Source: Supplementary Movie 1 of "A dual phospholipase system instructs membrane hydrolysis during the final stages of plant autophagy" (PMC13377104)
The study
The authors ask whether two related Arabidopsis phospholipases, LCAT3 and LCAT4, take part in autophagy. In this process, cargo is enclosed in double-membrane autophagosomes, which fuse with the large central vacuole and release their inner vesicle there as an autophagic body.

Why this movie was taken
It is part of the work on where LCAT3 is found in the cell and how it travels. Living roots of 7-day-old seedlings co-expressing LCAT3-GFP (the phospholipase; presumably green) and mCherry-ATG8F (marker of autophagy compartments; presumably magenta) were imaged by confocal microscopy. Seedlings had been starved of nitrogen and carbon for 3 h with 1 µM concanamycin A, which de-acidifies the vacuole, reducing degradation and letting GFP be seen there. The single merged panel is a small, highly magnified field of cytosol at the edge of the vacuole. Scale bar 2 µm. There are 60 frames; the frame interval is not stated and no clock is printed.

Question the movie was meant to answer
How are LCAT3-GFP signals positioned relative to mCherry-ATG8F-labelled compartments over time in this part of the cell?

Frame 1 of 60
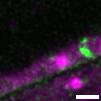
Under nitrogen and carbon starvation, this root cell is set to recycle its own cytoplasm. ATG8, attached to lipid, decorates the growing phagophore and stays on the autophagosome. When the outer membrane fuses with the vacuole, the inner vesicle is released as an autophagic body. Concanamycin A slows its breakdown, so delivered material should persist and GFP stay visible. LCAT3 is a phospholipase, so it could act on the membranes of this pathway; the movie asks whether, and when, it meets ATG8F compartments.

At the start, a thin layer of cytoplasm filled with diffuse mCherry-ATG8F lies between the almost unlabelled vacuole and a dark line, probably the wall shared with a neighbouring cell. ATG8F is concentrated in two compact bodies a little over 1 µm across, one in this layer and one beyond the line. They are probably autophagosomes or their precursors; their centres are saturated, so a hollow ring could be hidden and their stage cannot be read.

LCAT3-GFP is concentrated in an elongated body about 2.3 µm from the nearer ATG8F body, with a smaller, weaker, possibly ring-like structure on its vacuolar side. The strong signals are thus separate. Faint LCAT3-GFP may touch the edges of the ATG8F bodies, but it is close to background. One frame cannot show whether they will meet.

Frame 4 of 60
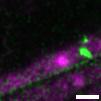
The LCAT3 and ATG8F compartments in the near cell stay apart, with their centres 2.1 to 2.3 µm from each other. Neither is being carried along the cytoplasmic layer, although actin-driven streaming moves many organelles in plant cells. They may be held locally, or too little time may have passed. The larger LCAT3-GFP body shortens and lengthens again in place, consistent with a flexible or tilting membrane compartment. Its smaller neighbour remains beside it, but the possible ring is no clearer.

The ATG8F body beyond the presumed wall fades steadily over these four frames and drifts about 0.3 µm, mainly along the wall, while the near one stays bright. It is probably leaving the focal plane. Release of ATG8 from its membrane is possible, but rapid vacuolar breakdown is less likely because concanamycin A is present and mCherry resists degradation. Faint LCAT3-GFP recurs beside this body but also weakens, so an association remains unproven.

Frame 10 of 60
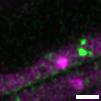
The far ATG8F body was not dismantled: it almost disappears by frames 6 and 7, then brightens again close to where it was. This supports movement out of and back into the focal plane, and argues against release of ATG8 from its membrane or breakdown. Faint LCAT3-GFP lies at its outer side as it returns, making proximity a little more credible, but the signal is too weak to show a shared membrane.

In the near cell, the larger LCAT3 compartment draws in from an elongated to a compact shape, then shows a small, dim lobe on the side away from the ATG8F body. This could be a tubule or bud, a neighbouring vesicle, or the same compartment tilting; no separation is visible. Its smaller companion now looks compact and brighter, weakening the idea of a ring. The near ATG8F body stays strongly labelled and about 2 µm from the larger LCAT3 compartment, so the two remain separate.

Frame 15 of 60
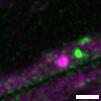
The larger LCAT3 compartment is now moving toward the near ATG8F body, so the two are no longer held at a fixed spacing. Their centres close from about 2 to 1.5 µm, mostly after frame 12. The LCAT3 compartment does nearly all the moving while the ATG8F body stays in place and strongly labelled. This could be short-range transport on actin, drift in the cytoplasm or the start of tethering; so small a step cannot separate these. A gap remains between the strong signals, so there is no evidence of contact or fusion.

The smaller LCAT3 compartment stays behind and stretches along the vacuolar edge in the last two frames, widening its distance from the larger one. The two therefore behave as separate, flexible compartments, although a thin connection cannot be excluded. The dim lobe comes and goes without detaching, so budding is not supported.

Across the presumed wall, the ATG8F body fades again, again probably by leaving focus.

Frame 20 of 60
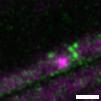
The larger LCAT3 compartment comes up to the near ATG8F body and then loses its compact form. Their centres close from about 1.5 to 1.3 µm, again because LCAT3 moves. In frame 18 it tapers to a point toward the ATG8F body's edge, the closest approach so far. This could be a membrane being pulled toward a contact, or a vesicle turning. The point is gone a frame later and the strong signals never merge, so brief contact is possible but fusion is not shown.

The smaller companion now becomes the more mobile compartment. It stretches toward the larger one in frame 18, brightens as a two-lobed body in frame 19, and by frame 20 lies as a pair of puncta nearly 1 µm farther along the vacuolar edge, beside what remains of the larger one. The larger compartment has meanwhile become small and dim, so the three make a zigzag chain. Because the pair has the same two-lobed form, it is more probably the moved companion than pieces of the larger compartment, although fragmentation or tilt through the focal plane cannot be excluded.

A weaker LCAT3 punctum appears on the ATG8F body's other flank, at the vacuolar edge, probably from out of focus. The ATG8F body stays in place, still strongly labelled.

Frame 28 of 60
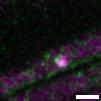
LCAT3 compartments now reach the near ATG8F body, a more convincing encounter than the brief approach in frame 18. The paired puncta, probably the former companion, travel together along the vacuolar side, and the leading one closes from about 1.3 to 0.5 µm, centre to centre. From frame 24 its signal abuts the vacuole-facing side of the ATG8F body, overlapping its rim in frame 25. Again LCAT3 does the moving while ATG8F stays put. The remnant of the larger compartment, which had approached first, dims about 1 µm away and is gone by frame 25, so it is not the one that arrives; it probably left focus.

The contact then changes place. In frame 26 a third LCAT3 spot lies on the adjoining flank, on the far side from where LCAT3 came. By frame 28 the pair has gone from the vacuole-facing side and one spot sits on that flank, with LCAT3 signal also within the ATG8F outline. The pair may have rolled around the body; but the flank spot was already present beside it in frame 26, so a second vesicle or a separate LCAT3 patch is equally possible. Objects this small overlap optically, so fusion is not established.

The punctum on the other flank stays about 1.2 µm away, nearly fades in frames 26 and 27, and is faintly back in frame 28.

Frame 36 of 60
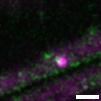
An LCAT3 spot now keeps to one flank of the ATG8F body, so this contact outlasts the earlier approaches. It is not where the paired puncta first arrived: it sits on the flank away from the direction they came, only partly turned toward the vacuole. There it lies about 0.3 to 0.4 µm from the body's centre, overlapping the ATG8F rim, clearly in frames 29, 31, 33, 34 and 36 and weakly in frames 30, 32 and 35, when it probably tilts out of focus or is lost in noise. Its repeated return to the same side suggests tethering or a fixed LCAT3-rich patch on the autophagic membrane. Whether it is one of the arriving puncta or another LCAT3 structure cannot be told. The LCAT3 signal inside the ATG8F outline in frame 28 does not persist, which weakens the case for LCAT3 spreading through the body or fusing with it.

The ATG8F body remains in place and well labelled. Its dimmer centre in frames 29 and 32 is too slight and fleeting to establish a hollow autophagosome.

The second LCAT3 punctum, in the place held by the one that appeared on this flank by frame 20, stays about 1.2 to 1.4 µm away without docking.

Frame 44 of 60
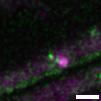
The docked LCAT3 keeps its place on the same flank of the ATG8F body, which strengthens the case for tethering over a chance pass. It overlaps the rim throughout, about 0.4 µm from the body's centre, strongest in frames 38 to 40 and again in 42, and weaker in frames 41, 43 and 44, while the ATG8F body barely moves. Because the LCAT3 stays a discrete spot rather than spreading around the body, a docked vesicle or local membrane patch fits better than fusion. Recovery within a frame or two, as in frame 42, suggests that the fading is tilt or focus rather than loss of LCAT3.

The second LCAT3 punctum closes from about 1.3 to 1.1 µm by frame 40, then holds near there without docking. In frame 40 the two LCAT3 puncta and the ATG8F body form a nearly continuous chain, but a gap reopens, so a connecting membrane is only possible.

Other LCAT3 puncta lack ATG8F: one farther along the vacuolar edge persists, and one elsewhere in the cytoplasm is bright only around frame 39, probably passing through focus. LCAT3 compartments are therefore not all autophagosome-associated. A faint ATG8F bulge on the vacuolar side in frames 43 and 44 is too weak to interpret.

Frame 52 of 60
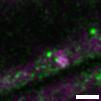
The LCAT3 contact on the ATG8F body is still there, and its signal recovers. Weak in frame 44, it is clear again in frames 47, 49, 50 and 52, always on the same flank about 0.4 to 0.5 µm from the body's centre. This return, with no loss of diffuse LCAT3-GFP in the cytoplasm, argues against bleaching or loss of LCAT3 and favours tilt or small focus changes. Its overlap stays at the rim, so a tethered vesicle or local membrane patch still fits better than fusion.

The second LCAT3 punctum backs away from about 1.1 to 1.4 µm in frame 45 and stays about that far until it comes in to 1.2 µm in frame 52, compact and bright throughout, so being near an autophagic compartment does not by itself lead to docking. The punctum farther along the vacuolar edge brightens in place, probably coming into focus, and still lacks ATG8F, as does a bright LCAT3 punctum now seen in the neighbouring cell.

The ATG8F body has dimmed by about a quarter since the start, as has diffuse mCherry in both cells to a greater extent, so bleaching explains this better than release of ATG8. By frame 52 the body looks patchier, and its vacuolar-side bulge is clearer. Membrane extension or a second small ATG8F structure could explain this, but one noisy frame cannot establish remodelling.

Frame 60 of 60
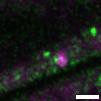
The LCAT3 contact lasts to the end of the movie: one LCAT3 spot still lies on the same flank of the ATG8F body, about 0.3 to 0.5 µm from its centre. It overlaps the rim in frames 55 and 56, is weak in frames 57 to 59 and is clear again in frame 60. The ATG8F body has now shifted by about 0.3 µm along the cytoplasmic layer, and the contact spot has shifted with it while the wall and the LCAT3 punctum farther along have not. Moving together supports a tethered vesicle or fixed membrane patch, although local cytoplasmic movement could carry both; a shared membrane remains unproven.

The second LCAT3 punctum comes within about 1.0 µm by frame 55, bridging to the docked spot, and ends about 1.3 µm away. Part of this approach is the ATG8F body moving toward it. The repeated approach and retreat suggests loose confinement or a flexible link, not progressive recruitment. The punctum farther along the vacuolar edge still lacks ATG8F.

The ATG8F bulge recurs, often making the body elongated toward the vacuole, so it is probably real, but tilt could explain it as well as membrane extension. Neither vacuolar fusion nor release of an autophagic body is seen. Overall, LCAT3 compartments are mobile and mostly separate, with one making a lasting local contact.

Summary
Starved of nitrogen and carbon, the root cell recycles its cytoplasm through ATG8-coated autophagosomes bound for the vacuole; concanamycin A slows breakdown there. Frame interval is unknown, so times are frame numbers.

The near cell kept one ATG8F body, probably an autophagosome or precursor, in its thin cytoplasmic layer, almost stationary until about frame 50. LCAT3-GFP occupied separate, mobile, shape-changing compartments. The larger one closed from about 2.3 to 1.3 µm by frame 20, with a brief approach in frame 18, then dimmed without docking. A pair of puncta, probably the smaller compartment, passed it along the vacuolar side and reached the vacuole-facing side of the ATG8F body in frames 24 to 27. From frame 28 to frame 60 an LCAT3 spot recurred instead on the adjoining flank, about 0.4 µm from the centre, fading at times; a second punctum hovered about 1.0 to 1.5 µm away. Late in the movie the ATG8F body shifted by about 0.3 µm and the flank spot went with it. Neither complete merging of the markers nor vacuolar delivery was seen. ATG8F dimmed alongside diffuse mCherry, probably by bleaching. Across the presumed wall, another ATG8F body probably left focus, returned by frame 10, then faded again.

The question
LCAT3-GFP and mCherry-ATG8F mostly mark separate compartments, but LCAT3 approaches an ATG8F body and remains beside it, with partial overlap. Frames 1 and 10 show separation, frames 24 and 25 arrival, and frames 28, 36, 44, 52 and 60 the recurring contact on a different side. The movie answers the positional question partly: it shows the sequence in one cell and around one ATG8F body. It cannot show that the arriving puncta became the lasting spot, or tell a docked vesicle from an LCAT3 patch on the autophagosome, because the contact is near the resolution limit and the signal fluctuates. It does not test whether LCAT3 acts in autophagy or enters the vacuole.

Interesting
First, LCAT3 moved while ATG8F stayed nearly still during the encounter, so the autophagic body may be anchored, perhaps to ER, cytoskeleton or tonoplast. The low mobility before frame 50 is clear, its cause unknown. Markers for these structures, with actin or microtubule disruption, would test it.

Second, LCAT3 kept to one flank and shifted with the ATG8F body, while a nearby punctum did not dock. This could mean a specialised contact site or limited docking competence. In Arabidopsis, autophagosomes join multivesicular bodies to form amphisomes before reaching the vacuole (PMC9584626), so the LCAT3 spot could be such a body; this movie has no marker for one. I am moderately sure of the persistence and the shared movement, but not that the same vesicle stayed throughout. A multivesicular-body marker such as VPS23A, fast 3D super-resolution imaging and correlative electron tomography would help; catalytically inactive LCAT3 would show whether activity matters.

Third, the ATG8F body developed a recurring vacuolar-side bulge, faint in frames 43 and 44 and clearer from frame 52, especially frames 53 and 56 to 59. It could be membrane extension, a second structure or tilt; confidence in the cause is low. 3D imaging with a tonoplast marker could distinguish these, and a phagophore marker such as ATG5 would test whether the membrane is still forming.

